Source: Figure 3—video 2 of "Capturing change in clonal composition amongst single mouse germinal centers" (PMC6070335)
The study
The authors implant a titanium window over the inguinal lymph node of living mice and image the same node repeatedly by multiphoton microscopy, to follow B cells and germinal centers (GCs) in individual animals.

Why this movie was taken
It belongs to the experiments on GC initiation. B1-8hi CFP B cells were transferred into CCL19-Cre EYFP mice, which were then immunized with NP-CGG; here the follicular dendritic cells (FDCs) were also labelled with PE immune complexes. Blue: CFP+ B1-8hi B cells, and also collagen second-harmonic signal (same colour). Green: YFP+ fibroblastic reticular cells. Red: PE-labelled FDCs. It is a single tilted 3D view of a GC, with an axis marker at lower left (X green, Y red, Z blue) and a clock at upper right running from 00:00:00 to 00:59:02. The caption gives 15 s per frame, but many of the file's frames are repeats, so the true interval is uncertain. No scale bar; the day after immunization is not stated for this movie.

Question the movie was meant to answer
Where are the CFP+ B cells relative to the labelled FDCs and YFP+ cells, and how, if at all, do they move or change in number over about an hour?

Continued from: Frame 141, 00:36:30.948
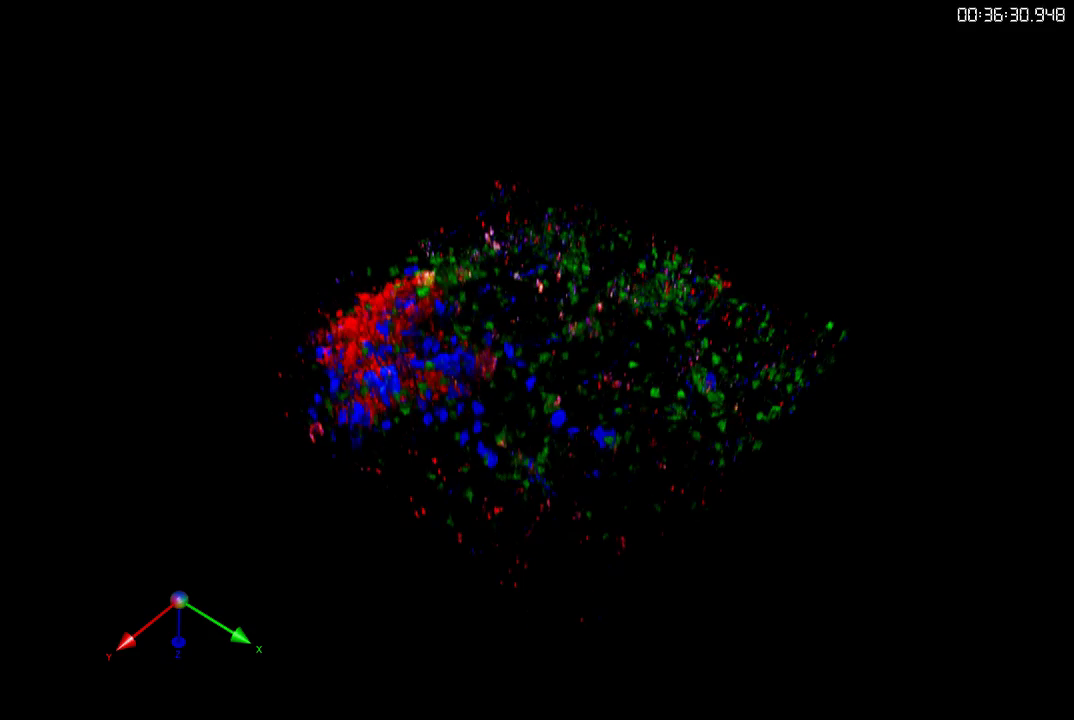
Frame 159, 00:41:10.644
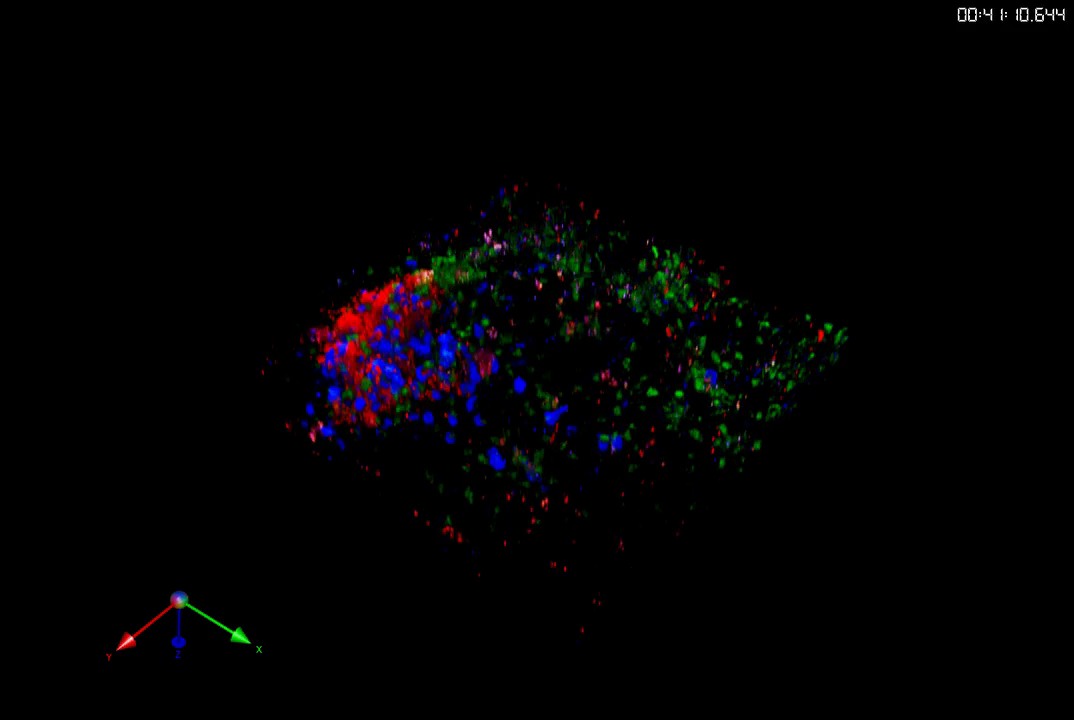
The CFP+ B cells are swapping clumped contacts for new ones while staying at the FDCs. The band toward the network's inner end breaks into separate cells within about two and a half minutes, then several bunch into a compact column. On the outer flank, a dense CFP+ group opens into rounded cells with PE between them. This fits motile B cells repeatedly changing neighbours and probably FDC contacts, although depth shifts could contribute.

Outside the cluster, cells are in different motility phases. One moves toward the FDCs by about a cell diameter. Its large neighbour, which had rounded and stalled, stretches again with little net displacement, probably repolarising before another run. Farther out, a CFP+ body beside YFP+ signal resolves into two lobes with that signal between them. Two B cells touching a stromal cell is one possibility, but overlap in projection is another, and division is not demonstrated. The FDC network holds position; B cell number remains undetermined.

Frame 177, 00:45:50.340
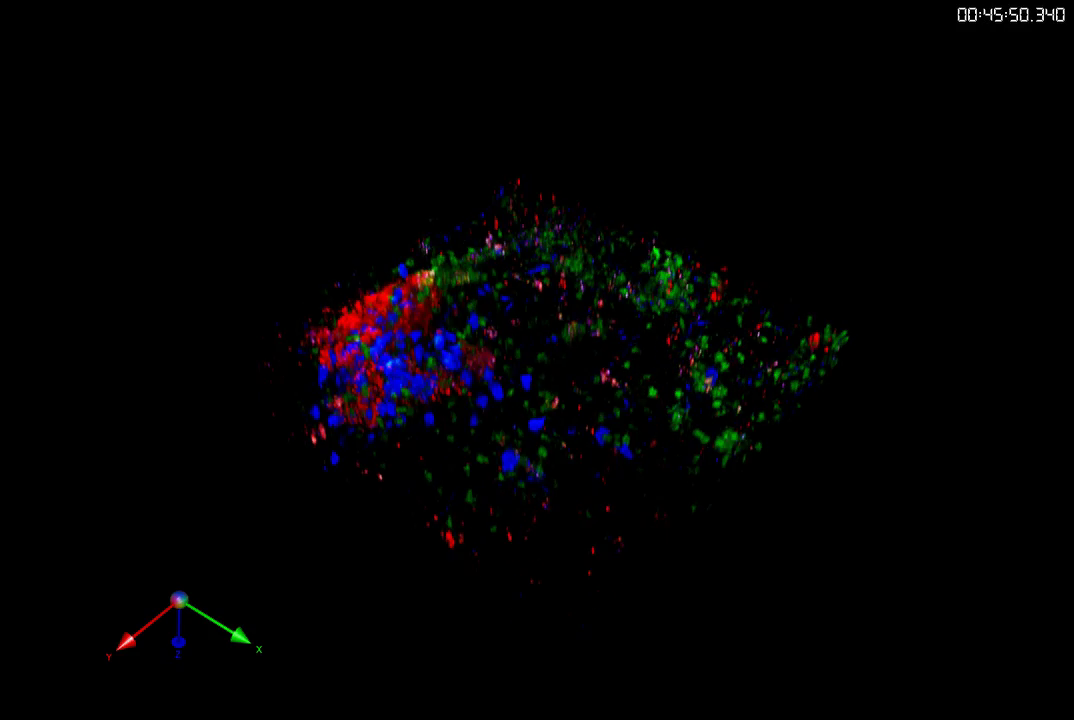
The CFP+ B cells show each phase of stop-and-go crawling, while the FDC network keeps its place. The elongated cell outside the cluster moves a little over a diameter toward the FDCs, mostly within about three minutes, then rounds up and pauses, as expected when a migrating cell loses polarity. The large CFP+ body beyond it creeps slowly the other way, toward a YFP+ patch, and a third neighbour barely moves.

The two-lobed body farther out closes up within about 45 seconds, then splits after roughly two minutes into two rounded cells that move apart and stall. Its repeated joining and parting favours two cells in contact, though division is not excluded. The YFP+ signal no longer separates them, so the earlier arrangement was probably overlap rather than stable stromal contact.

At the network's inner end, the compact column loosens and several cells sit just beyond the PE-loaded rim, while others bunch over the middle. Local exchange explains this without a change in number.

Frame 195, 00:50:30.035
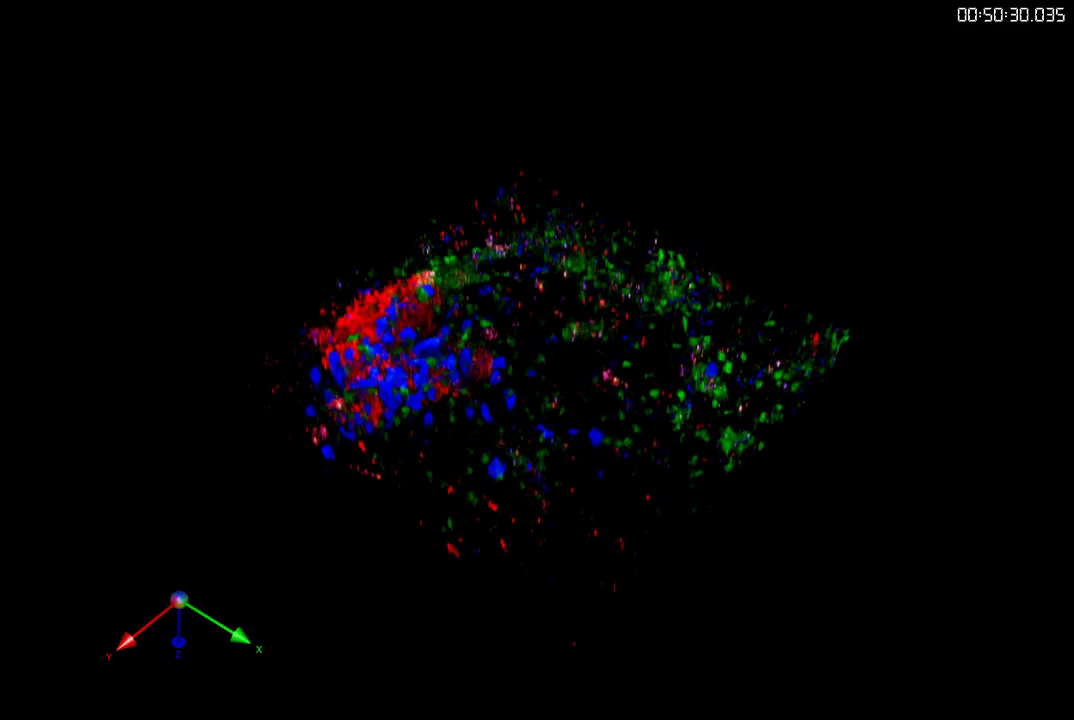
The CFP+ B cells alternate pauses with short, slow runs. Just outside the cluster, the recently rounded cell stays put for about two and a half minutes, then elongates and creeps away from the FDCs by about a diameter over the next two or so, dimming as it goes. This fits renewed actin polarisation after a pause. A cell nearer the flank also stretches and creeps outward by about a diameter, while the large CFP+ body beyond them elongates, moves most of its own diameter away from a YFP+ patch and rounds up again.

Of the two cells that parted farther out, one hardly moves; the other fades from view within a few minutes, probably by changing depth. Its loss cannot be read as death. A lone CFP+ cell becomes bright at the outer edge of the B cell side within the first minute and stays.

Among the FDCs, many CFP+ cells now look elongated and more spread toward the outer rim, suggesting active crawling. One appears where the PE-loaded network meets YFP signal, directly beside a YFP+ body, and holds that place for the rest of the interval. Paused B cell-stroma contact is possible, though overlap in depth is too. The network holds position, and cell number remains undetermined.

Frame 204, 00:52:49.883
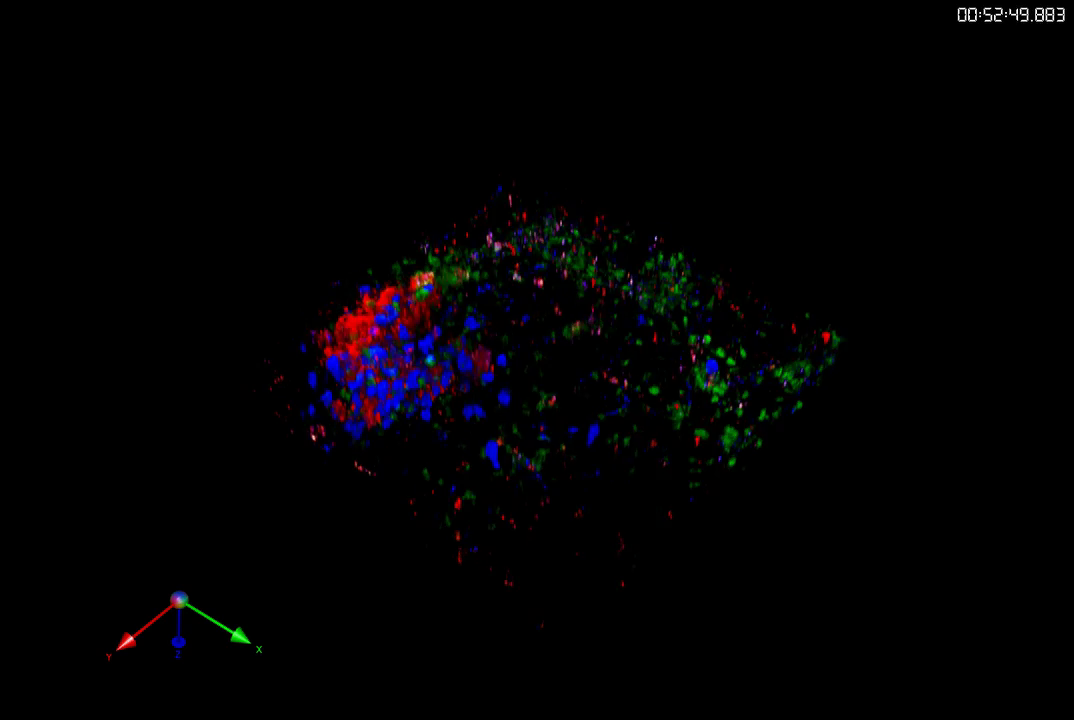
A few outlying CFP+ B cells start new runs, while those among the FDCs shift from stretched, crowded shapes toward separate rounded ones. The continuous B cell mass over the network breaks up within about 90 seconds. Some cells have probably paused and rounded, but CFP, PE and especially YFP all dim over the same two minutes, and no extra PE shows in exchange. Much of the opening therefore probably comes from optics or depth rather than respacing.

Outside the cluster, the large CFP+ body stretches within about 45 seconds and moves nearly a cell diameter toward the FDCs, consistent with repolarisation after its pause. A cell farther out also elongates but gains little ground. Two cells just beyond the flank meet and stay joined, so new contacts keep forming.

The lone cell at the outer edge of the B cell side fades, while another appears near the network's inner end and stays; both probably changed depth. The CFP+ cell where PE meets YFP remains beside its YFP+ body with almost no displacement, now for about six minutes. Such a long pause, while others crawl, makes stable contact with stroma more plausible than chance passing, though overlap is not excluded. Cell number remains undetermined.

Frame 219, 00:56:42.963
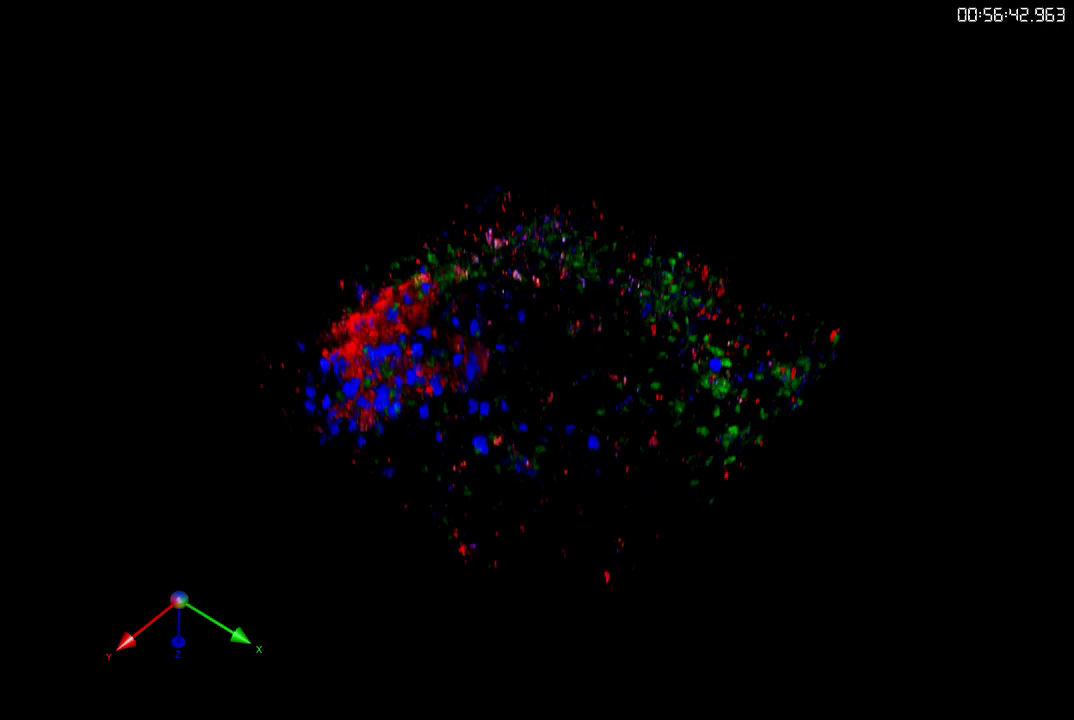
The CFP+ B cells outside the cluster mostly end their runs and pause, while those among the FDCs keep exchanging neighbours. The large CFP+ body loses its stretched shape over about three minutes and rounds up after advancing most of its own diameter toward the FDCs. The elongated cell farther out also rounds up, after shifting by somewhat less than a diameter without coming nearer the FDCs. Both fit loss of migratory polarity at the end of a run. Just beyond the FDC flank, the joined pair resolves into two rounded cells within about 90 seconds, and they stay close, so this was another brief contact rather than shown division.

Within the network, the B cell mass is briefly dense along its open side, then opens into separate cells with PE in many of the places they leave. Some have probably crawled elsewhere. But visible CFP there falls by about a fifth while YFP falls by almost a third across the field, two cells beyond the flank fade nearly in place, and another slowly appears near the inner end, so depth or optical changes contribute. The apparent thinning is therefore not evidence of B cell loss, and the FDC network stays in place.

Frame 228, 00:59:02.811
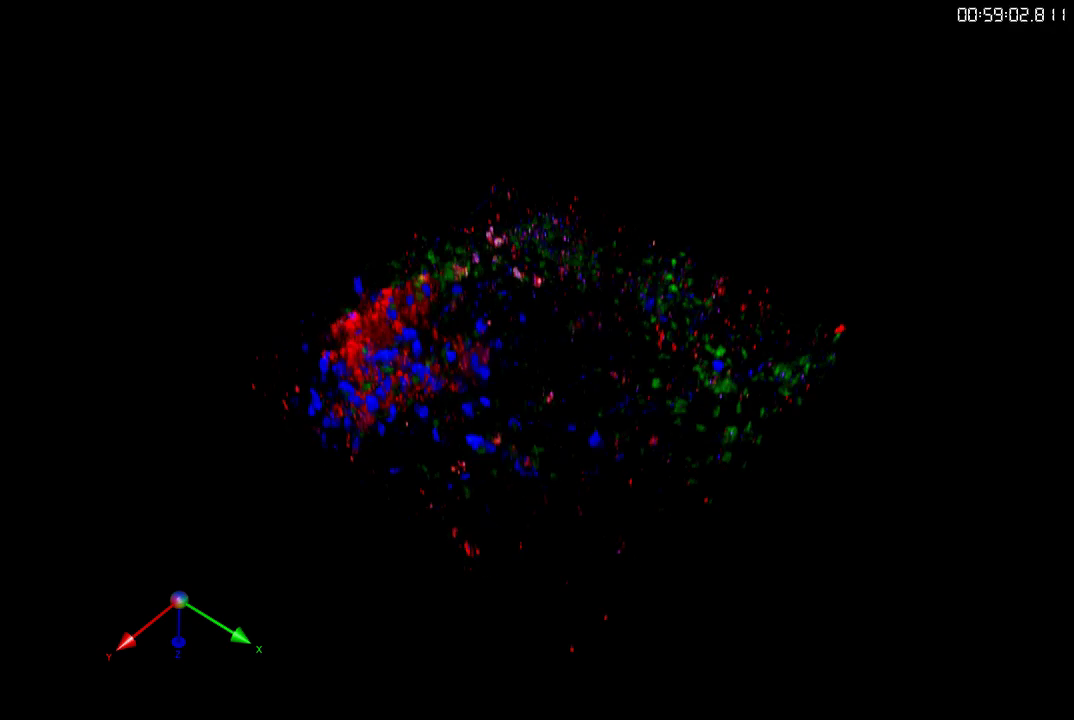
The CFP+ B cells finish the hour still crawling locally around the FDC network. The large CFP+ body outside the cluster stretches again over the last minute and a half, with almost no net displacement, as if repolarising; a second cell touching it is also possible. The pair just beyond the flank stays close, and a neighbour at the network's inner end creeps most of a diameter away from the PE-loaded area.

On the opposite rim, a faint CFP+ cell becomes larger and elongated just outside the FDCs, probably emerging from depth. Where PE meets YFP, one CFP+ cell still holds the place it has kept for some twelve minutes, although its YFP+ neighbour has faded with the rest of the field. Within the network, several cells look elongated, and the B cell mass breaks into new groups.

Over the hour, most CFP+ cells remain among or beside the FDCs, away from the main YFP+ patches. Their uncoordinated stop-and-go movement fits local antigen search, probably under CXCL13 retention. Visible CFP ends about a third lower than at the start, but YFP is down by about four fifths and PE by over a third, so the decline tracks how well the tissue is seen. Neither division nor a real change in number is shown.

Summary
FDCs display PE-labelled immune complexes, and CFP+ B1-8hi B cells crawl among and beside them, probably searching for antigen under CXCL13 retention known from other work. At 0 min, B cells pack along one flank of a compact FDC network, with YFP+ cells mostly outside it. Over the first 18 min, B cells rearrange and outliers move both toward and away from the FDCs. From about 19 to 46 min, neighbours touch and part: one two-lobed body closes by 31 min and is two separate cells by 46 min. Runs and rounded pauses continue to 59 min. One CFP+ cell behaves differently, holding its place beside a YFP+ body at the FDC edge from about 47 min to the end. The network keeps its location, but visibility does not stay constant. YFP drops by about a third between 18 and 19 min, mostly in one step, is down by almost four fifths at 29 min, partly recovers by 31 to 50 min, and ends at about a fifth of its starting area. CFP over the FDCs shares the dip and recovery around 29 min and the final fall. Because YFP returns and its bodies keep their places while dimming, optics or sampled depth changed; much of the apparent B cell thinning and bunching need not be crawling.

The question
Partly answered. Position is clearest: most CFP+ cells lie among or beside the FDCs, while the main YFP+ patches lie mostly outside, with a few CFP+ cells near them (0, 18, 31, 46 and 59 min). True contact cannot be told from overlap in this tilted view. B cells move locally and without a common direction: of 30 outlying tracks lasting at least five minutes, 16 end nearer the FDCs and 14 farther away. The clock advances about 47 s per new image, and these cells typically shift about a sixth of a cell diameter in that time, or up to three diameters over tens of minutes. Naive B cells on FDCs have been measured near 8 µm per minute (PMC9627044), roughly a diameter a minute, so these outliers look slow; but projection hides depth, tracking favours slow cells, and there is no scale bar. Movement inside the crowded cluster could not be tracked cell by cell. Number is not answered: visible CFP area rises by about a fifth by 10 min and ends a third below the start, but cells overlap, share their channel with collagen, and fade together with the stroma. No division or lasting departure is established.

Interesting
1. B cells are offset toward one FDC flank, by about two to three cell diameters in this view, throughout the hour. This could be an early dark zone, or follicle B cells outside a GC. Confidence is moderate to high for the offset, since overlying cells also hide PE, and low for zoning. Test with CXCR4, CD86 and a cell-cycle reporter on a stated day.

2. Several CFP+ bodies join and part over minutes, while one stays beside a YFP+ body for some 12 min. The first may be brief B cell contacts, or occasionally late division; the second may be a B cell paused on stroma. Confidence is moderate for contact between B cells, low for stromal contact. Test with two differently labelled B cell populations, a nuclear reporter and 3D tracking.

3. The PE-loaded FDC network shows little YFP except along the edge meeting a YFP+ patch, although in the companion movie of the same reporter a dense YFP+ mass adjoins the CFP+ germinal center. In lymph nodes, CCL19-expressing embryonic precursors give rise to FDCs as well as reticular cells (PMC12651234), so this could mean incomplete recombination, a distinct precursor, or PE masking weak YFP. Confidence is low to moderate. Test by staining CD21/35 and YFP in sections, with single-channel stacks.

